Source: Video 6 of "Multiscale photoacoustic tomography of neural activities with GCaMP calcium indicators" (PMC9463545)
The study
The authors test whether photoacoustic imaging, which detects ultrasound produced when tissue absorbs laser pulses, can record neural activity reported by GCaMP calcium indicators in fly brains, mouse brain slices and living mouse brains.

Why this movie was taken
It is an independent fluorescence check for the photoacoustic slice experiments, using the same preparation and stimulation. An acute, live 300 µm coronal brain slice from a 3-month-old GCaMP6f transgenic mouse sits in artificial cerebrospinal fluid and is given high-potassium solution (150 mM KCl is stated for the photoacoustic set-up) as a stimulus to depolarise neurons. Left: wide-field fluorescence (2× objective, 488 nm excitation) in grey; GCaMP6f is brighter when calcium rises. Right: a yellow trace of fractional fluorescence change (%) against time. Printed labels mark "Before perfusion" and "High potassium perfusion". A red dashed box is shown in the later part; it is probably the region measured for the trace, but this is not stated. Printed clock 0.2 to 99.8 s. Scale bar 1 mm.

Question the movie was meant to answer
Does GCaMP6f fluorescence in the slice change with high-potassium perfusion, and if so where, when and in what way?

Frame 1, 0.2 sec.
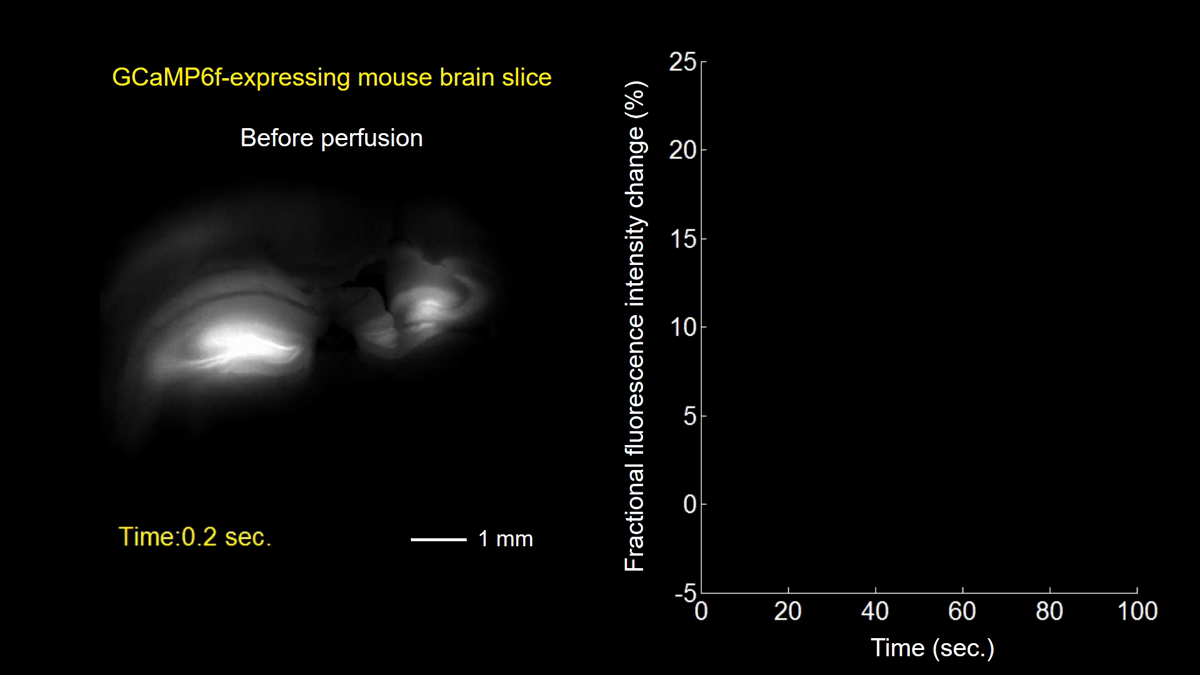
The slice is a living circuit cut from the brain, whose neurons normally keep cytosolic calcium very low, around 100 nM in other preparations. They hold a negative resting potential, set largely by the steep potassium gradient across their membranes, while pumps and exchangers remove calcium. Raising external potassium collapses that gradient, so the neurons should depolarise, voltage-gated calcium channels open, and calcium enter. Released glutamate could add more calcium through NMDA receptors. GCaMP6f reports this because calcium-bound calmodulin grips the M13 peptide and brightens the attached fluorophore.

Now, before perfusion, the slice is at rest as far as one frame can tell, and the trace has no points yet. The hippocampal formation, recognisable by its curved layers, dominates the fluorescence on both sides of the midline, and the overlying cortex is much dimmer. A thin dark arc between them is probably callosal or alvear white matter, which has few cell bodies. The brightest core is probably in or near the dentate gyrus. This pattern mostly reflects how much indicator each region expresses and how densely its cell bodies and dendrites are packed, with uneven illumination possibly contributing, so it does not show that the hippocampus is more active. Only a change from this baseline can report a calcium response.

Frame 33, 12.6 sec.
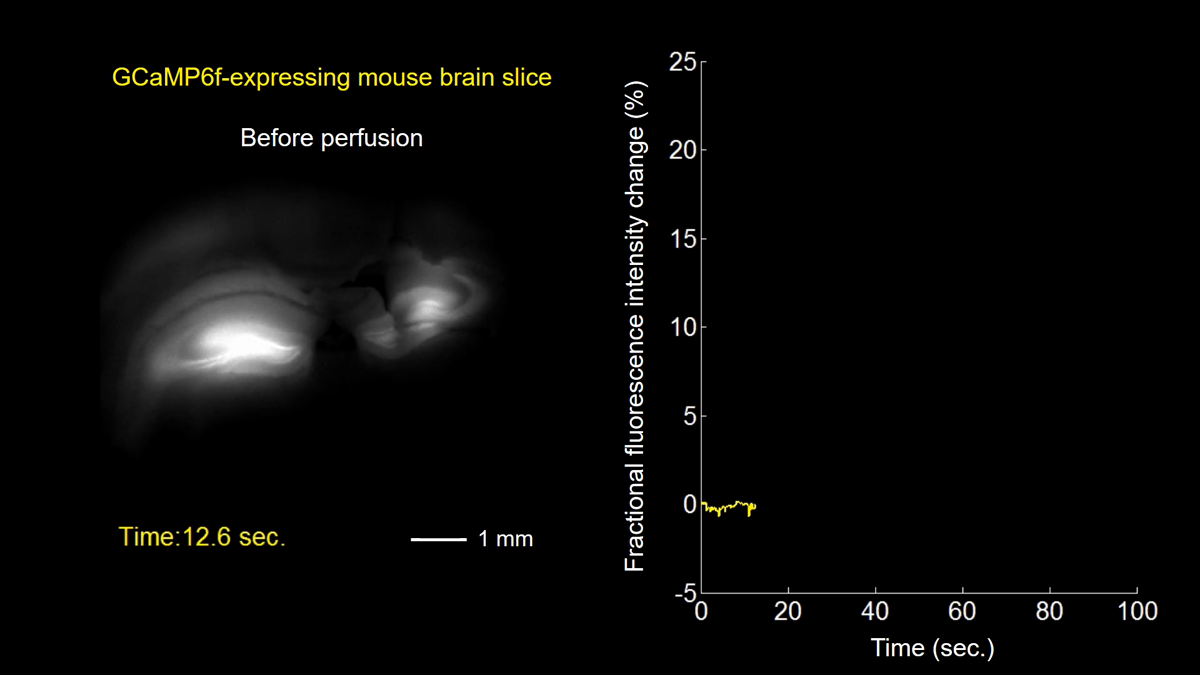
The slice's neurons hold steady at rest over these 12 seconds, with calcium leak and extrusion apparently in balance across the population. GCaMP6f fluorescence stays within about 1% of its starting level, and neither the hippocampus nor the cortex visibly brightens. Individual neurons may still be firing, but wide-field imaging sums many cells through the slice's thickness, so scattered, unsynchronised spikes would largely average out. What the trace argues against is a large synchronous discharge in the measured tissue.

The small, abrupt dips near 4 and 11 seconds are probably fluctuations in illumination or detection, because a GCaMP6f transient would rise quickly and decay more slowly. The signal also returns to about zero between them, so there is no sustained loss from bleaching or steady calcium drift so far. This quiet period sets the noise floor: a potassium response must rise clearly beyond roughly 1%.

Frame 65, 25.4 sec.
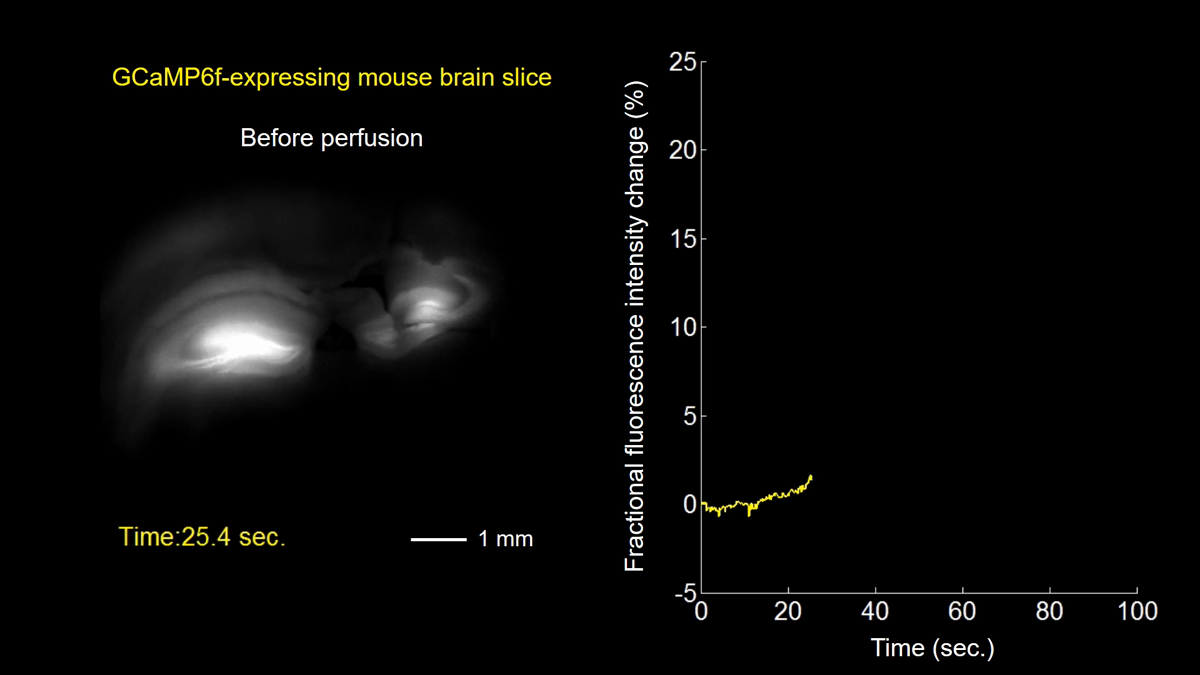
The slice's neurons are probably still near rest, although GCaMP6f fluorescence drifts upward while the label reads "Before perfusion". It climbs from just below zero to about 0.6% by 17 seconds, nearly levels off, then steepens to about 1.6%. A gradual depolarisation, with calcium entry slightly outpacing extrusion, could do this, and some potassium could be reaching the tissue early.

The spatial pattern fits a drift of the preparation better. Both hippocampi gain about 1% together, while the cortex over the smaller one loses 2 to 3%. At the same time the fine arcs of the larger hippocampus lose about a tenth of their contrast and the tissue near the midline moves by about 10 µm, so a slow change in focus or illumination probably contributes. Bleaching alone would lower the signal. Synchronous firing would give abrupt rises with decays, which are absent.

The baseline is therefore no longer flat, so the potassium response must be judged against this rise as well as the 1% noise.

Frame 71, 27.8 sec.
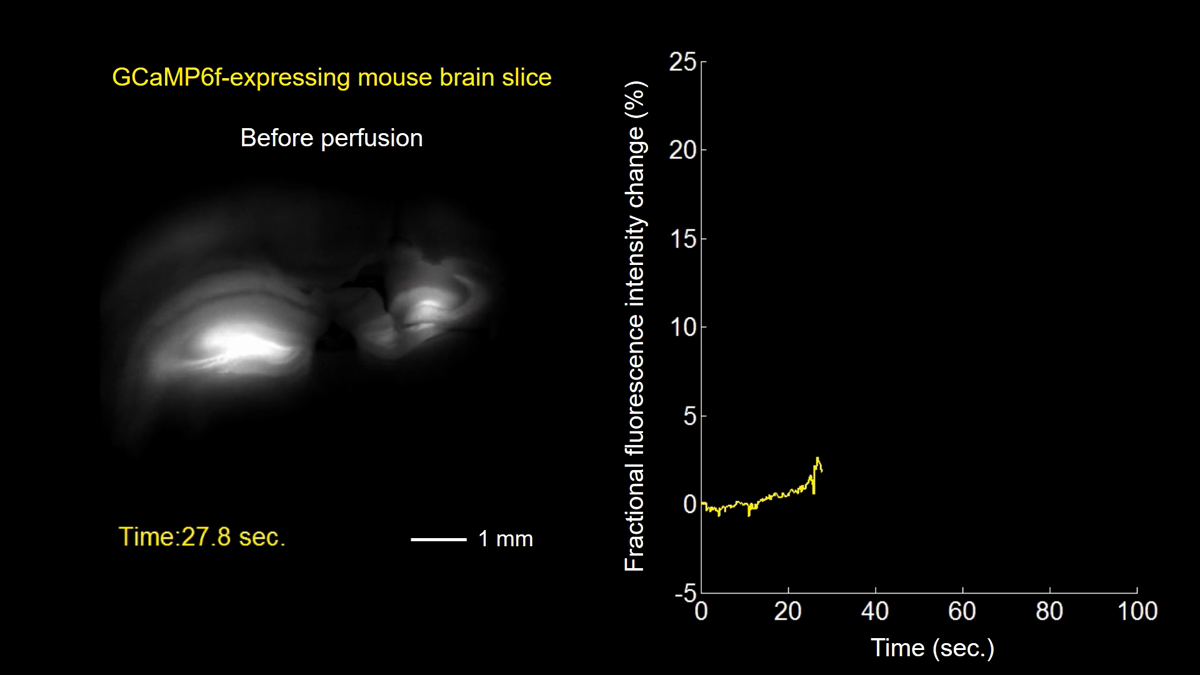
The slice is probably being nudged, perhaps by fluid entering the chamber, and one patch of cortex may be starting to gain calcium. The population signal drops from about 1.6% to 0.6%, jumps almost vertically past 2%, peaks near 2.6%, then falls to about 1.9%, all within roughly two seconds. At the jump, structures in both hemispheres shift by a few micrometres and brighten or dim along their edges together. That points to movement or focus rather than a whole population of neurons clearing calcium and regaining it in one step.

Two local changes follow. The cortex over the smaller hippocampus climbs about 5% above its baseline, beyond its noise of about 1%, as early depolarisation and opening of calcium channels would produce. The innermost folded layers of both hippocampi, possibly the crest of the dentate gyrus, instead dim by 5 to 9%, most simply through blurring. The core of the larger hippocampus does not brighten. The label still reads "Before perfusion", so a sustained, spreading rise is needed to establish a potassium response.

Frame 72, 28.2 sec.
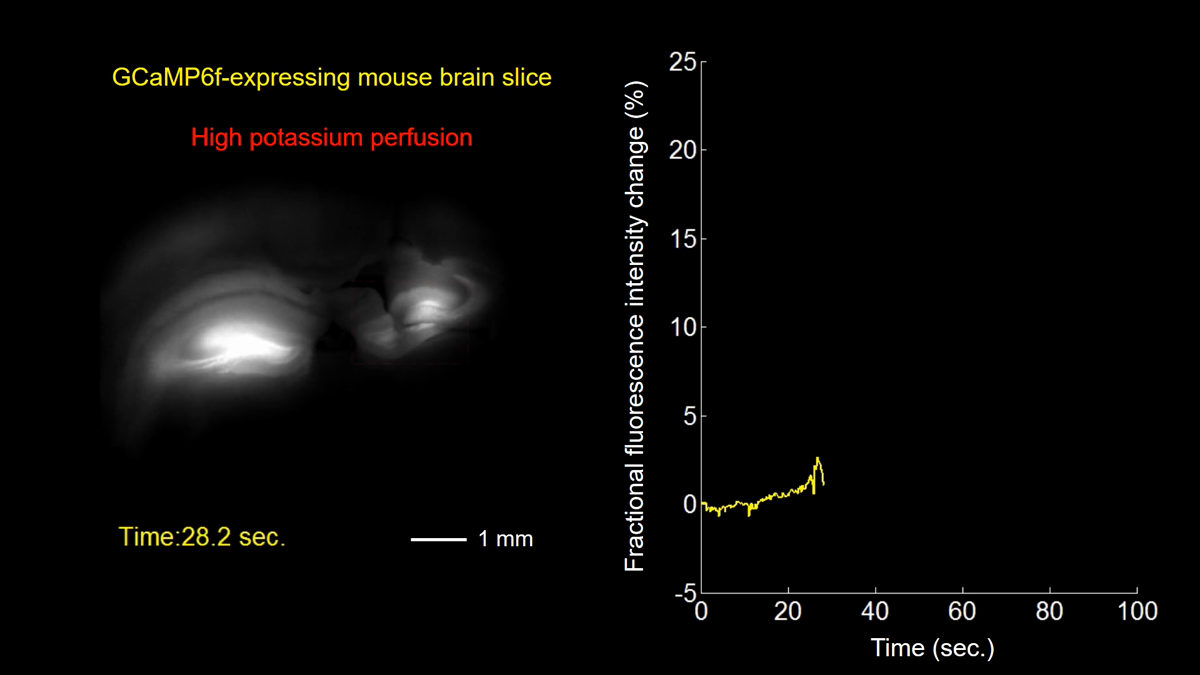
The cortex over the smaller hippocampus is probably already taking up calcium as the label changes to "High potassium perfusion", but the tissue behind the trace is not. That cortex reaches about 8% above its baseline. The plotted GCaMP6f signal instead keeps falling, from about 1.9% to 1.1% in 0.4 seconds, and neither hippocampus brightens.

Such a stagger is expected. Potassium has to wash across the chamber and then diffuse through the narrow, winding spaces between cells. At diffusion rates measured in other brain tissue, it would take a second or two to penetrate 50 µm but tens of seconds to equilibrate a 300 µm slice. Tissue near the incoming fluid, and superficial neurons within it, should therefore depolarise first.

The fall means the earlier jump was not the start of a sustained calcium rise. The innermost layers of both hippocampi dim further, so focus or tissue position settling after the disturbance fits better than neurons clearing a brief calcium load.

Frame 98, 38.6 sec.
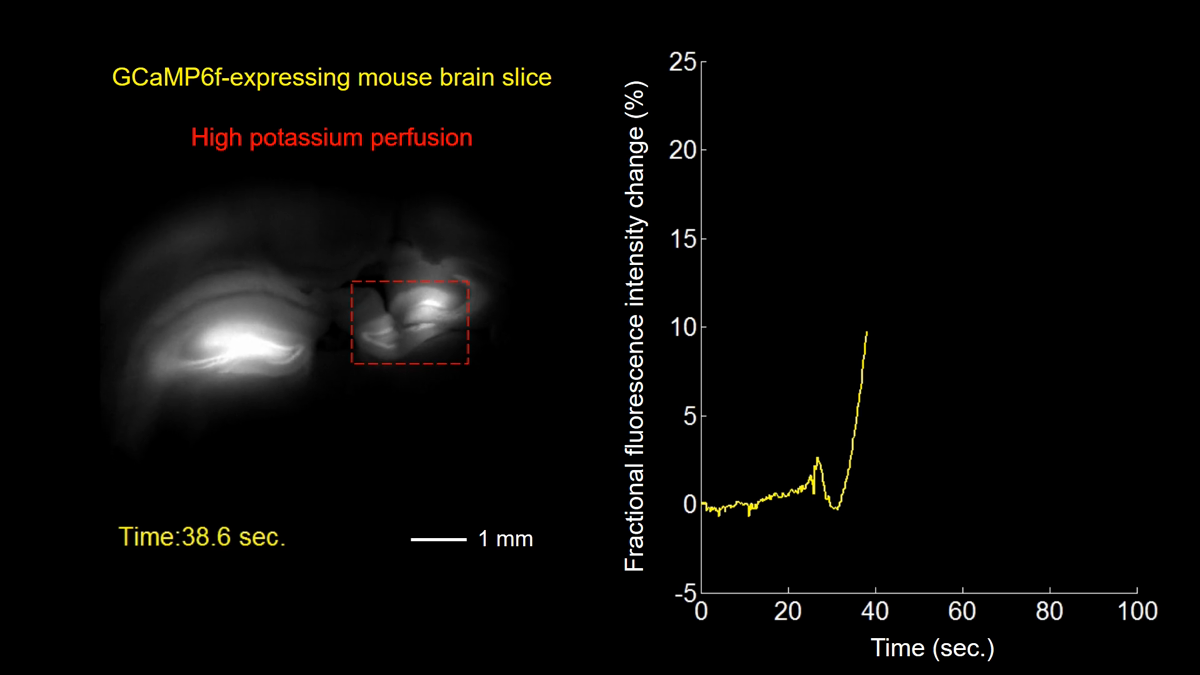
The slice's neurons are now depolarising and taking up calcium faster than they can clear it, region by region and almost entirely on one side. The trace, which closely follows the boxed tissue, bottoms just below zero near 31 seconds, then climbs ever more steeply to almost 10%. Rising potassium, recruitment of cells and channels, and GCaMP6f's cooperative calcium binding probably combine in this acceleration; released glutamate could reinforce it.

The cortex over the boxed hippocampus passes 10% first, near 29 seconds, and reaches almost 60%, although its dim baseline makes that percentage uncertain. The folded layers next to the midline, possibly dentate granule cells, pass 10% near 35 seconds and reach about 33%; the boxed bright core follows near 38. The larger hippocampus stays within about 1% overall.

From cortex to folded layers this is roughly 25 mm per minute, faster than the 1.4 to 8.6 mm per minute of spreading depolarisation in mouse hippocampal slices (PMC8663723). Potassium carried across the slice by the bath therefore explains the order better than a self-propagating wave.

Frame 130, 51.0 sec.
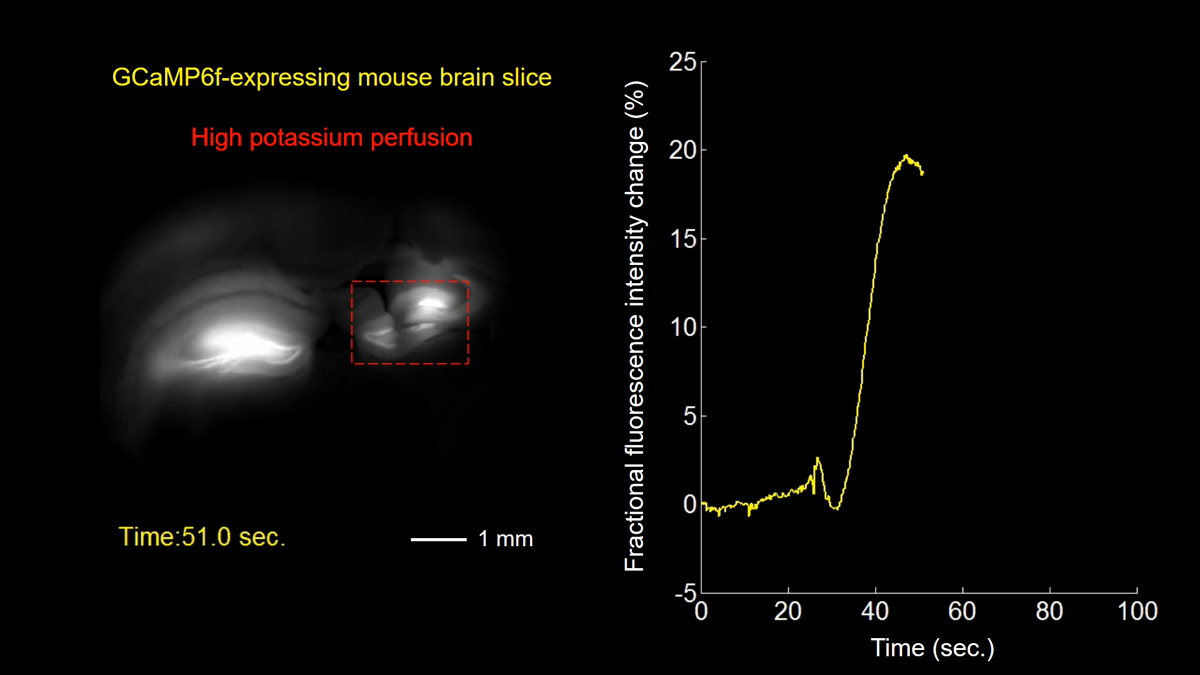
The boxed hippocampus passes from rapid calcium loading to near balance, then to a slight net loss. Its GCaMP6f fluorescence doubles from almost 10% to 19.7% near 47 seconds, but the climb slows from about 2.5% per second to almost nothing, and it slips to about 18.7% by 51 seconds. Each region turns over at its own time: the cortex above peaks near 39 seconds and has already fallen from about 59% to 49%, the folded layers by the midline peak near 44 seconds at 40%, and the bright core last. The broad summit therefore sums staggered responses. The larger hippocampus has gained only about 2%.

Sustained depolarisation probably limits its own calcium signal. In cultured neurons, high potassium abolishes spiking, probably by inactivating voltage-gated channels (PMC7711227); waning calcium-channel entry would then let pumps and mitochondria catch up. Indicator saturation could explain a plateau but not a fall. Bleaching, swelling or intracellular acidification, which dims GCaMP, could contribute, so the small decline does not show that neurons are repolarising.

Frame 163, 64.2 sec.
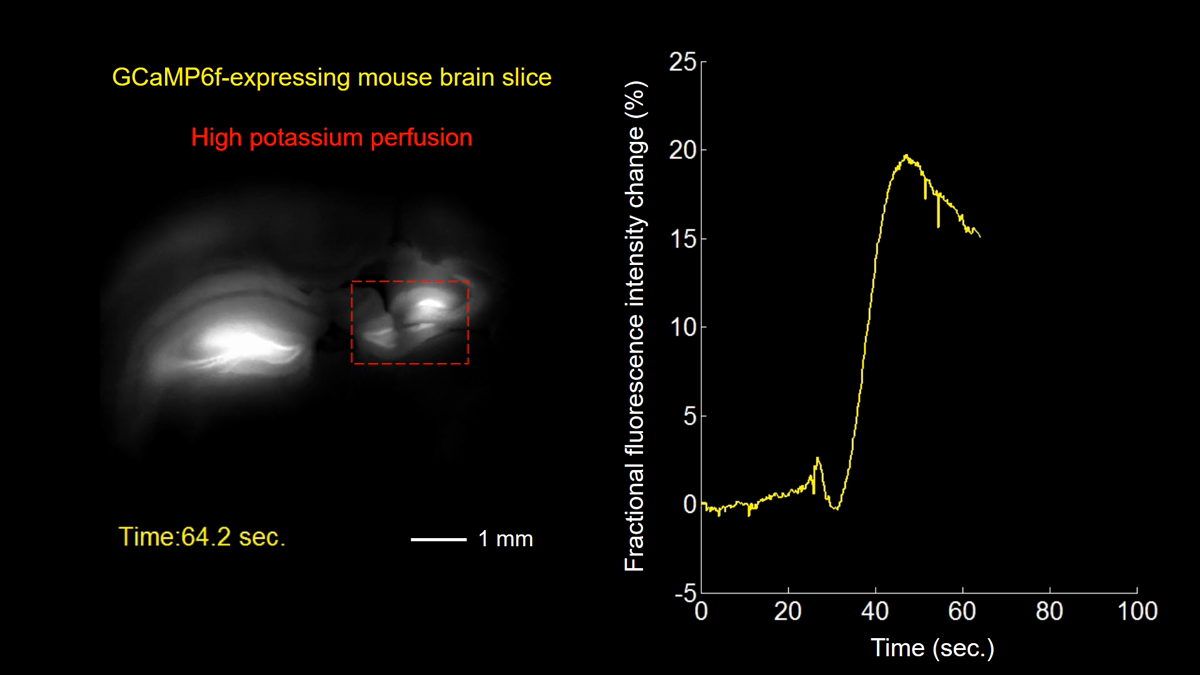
The boxed side's neurons probably remain calcium-loaded but are slowly losing part of that load while the label still reads high potassium. GCaMP6f fluorescence falls almost steadily from 18.7% to about 15%, roughly 0.3% per second, or about a ninth of the fastest rise. GCaMP6f releases calcium within about a second in other neurons, so its own kinetics cannot explain so slow a decline. Continued entry through incompletely inactivated channels, slightly outpaced by extrusion and mitochondrial uptake, is a better explanation.

The loss is confined to tissue that responded. The folded layers near the midline fall from about 38% to 31% and the cortex above from 49% to 35%, while the larger hippocampus holds near 2.5%. General bleaching, dimming or defocus should affect both sides, so a change within the responding cells is more likely. Acidification or swelling of those cells remains possible and could lower the signal without calcium leaving.

The two dips near 51 and 54 seconds recover almost instantly, too fast for population-wide calcium clearance and reloading, so they are probably recording artefacts.

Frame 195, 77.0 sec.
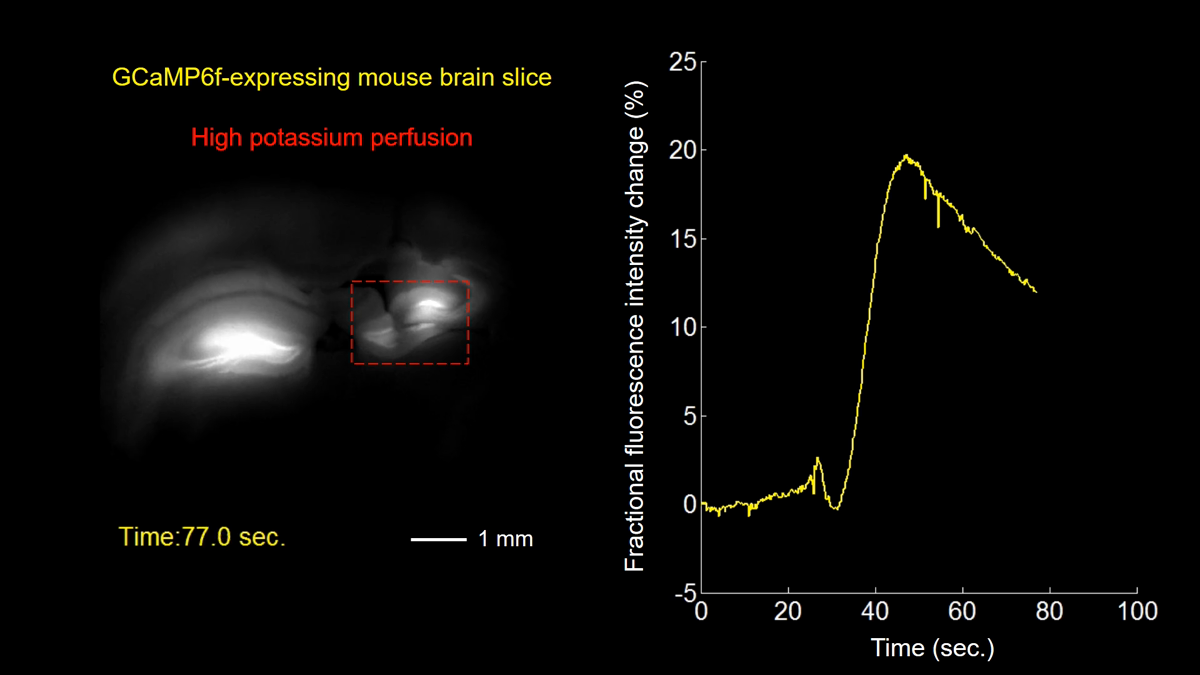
The boxed side's neurons probably keep shedding their calcium load, but in smaller steps as the load shrinks. GCaMP6f fluorescence falls from about 15% to 12%, slowing from roughly 0.3% to 0.2% per second, with about three-fifths of the peak rise remaining. Removal that scales with the remaining load would give this shape, although fluorescence is not proportional to calcium. The cortex above, which responded first, drops from about 35% to 22%, and the folded layers near the midline from 31% to 24%, so regions differ in how fast they recover.

Depolarisation may itself slow clearance. The sodium-calcium exchanger moves net positive charge inward as it expels calcium, so loss of the negative membrane potential weakens it, leaving more work for ATP-driven pumps and mitochondria. Dilution of the potassium in the bath could also let neurons partly repolarise, but only the label reports perfusion.

The larger hippocampus changes by only about half a percent, so a general dimming or defocus still gains no support. No second rise appears, as might follow if mitochondrial failure let calcium climb again, as in excitotoxically injured neurons.

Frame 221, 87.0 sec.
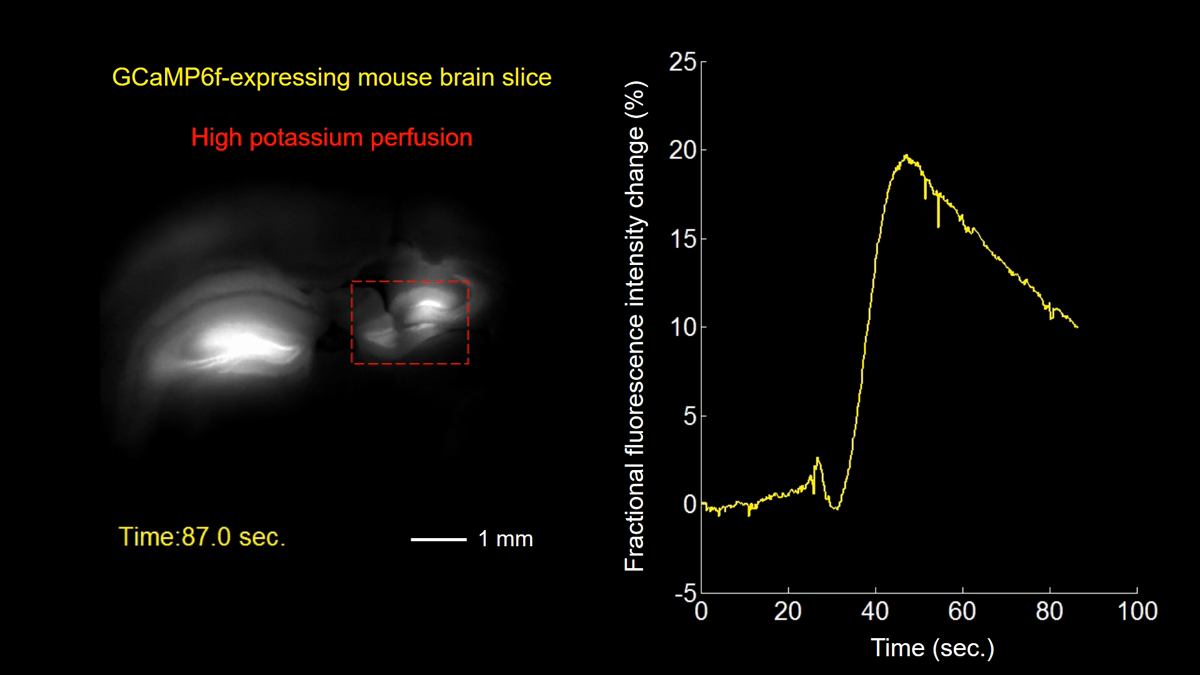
The slice's neurons have probably lost about half of their evoked calcium signal, and the loss continues at an almost unchanged pace. GCaMP6f fluorescence falls from 12% to 10%, about 0.2% per second, reaching half its peak some 40 seconds after the maximum. The remaining signal has shrunk by nearly 2% of itself each second since about 51 seconds, as an exponential decline would.

My earlier reading, that removal simply scales with load, may miss the slow step. Neurons in other preparations usually clear cytosolic calcium within seconds, so the tail more likely follows waning entry, as calcium channels slowly inactivate or bath potassium falls. Mitochondria slowly returning stored calcium could also prolong it. The trace cannot separate these, or show where it will settle.

The notch of about 0.6% near 80 seconds recovers within about a second and is within the early noise, so it is not evidence of renewed firing.

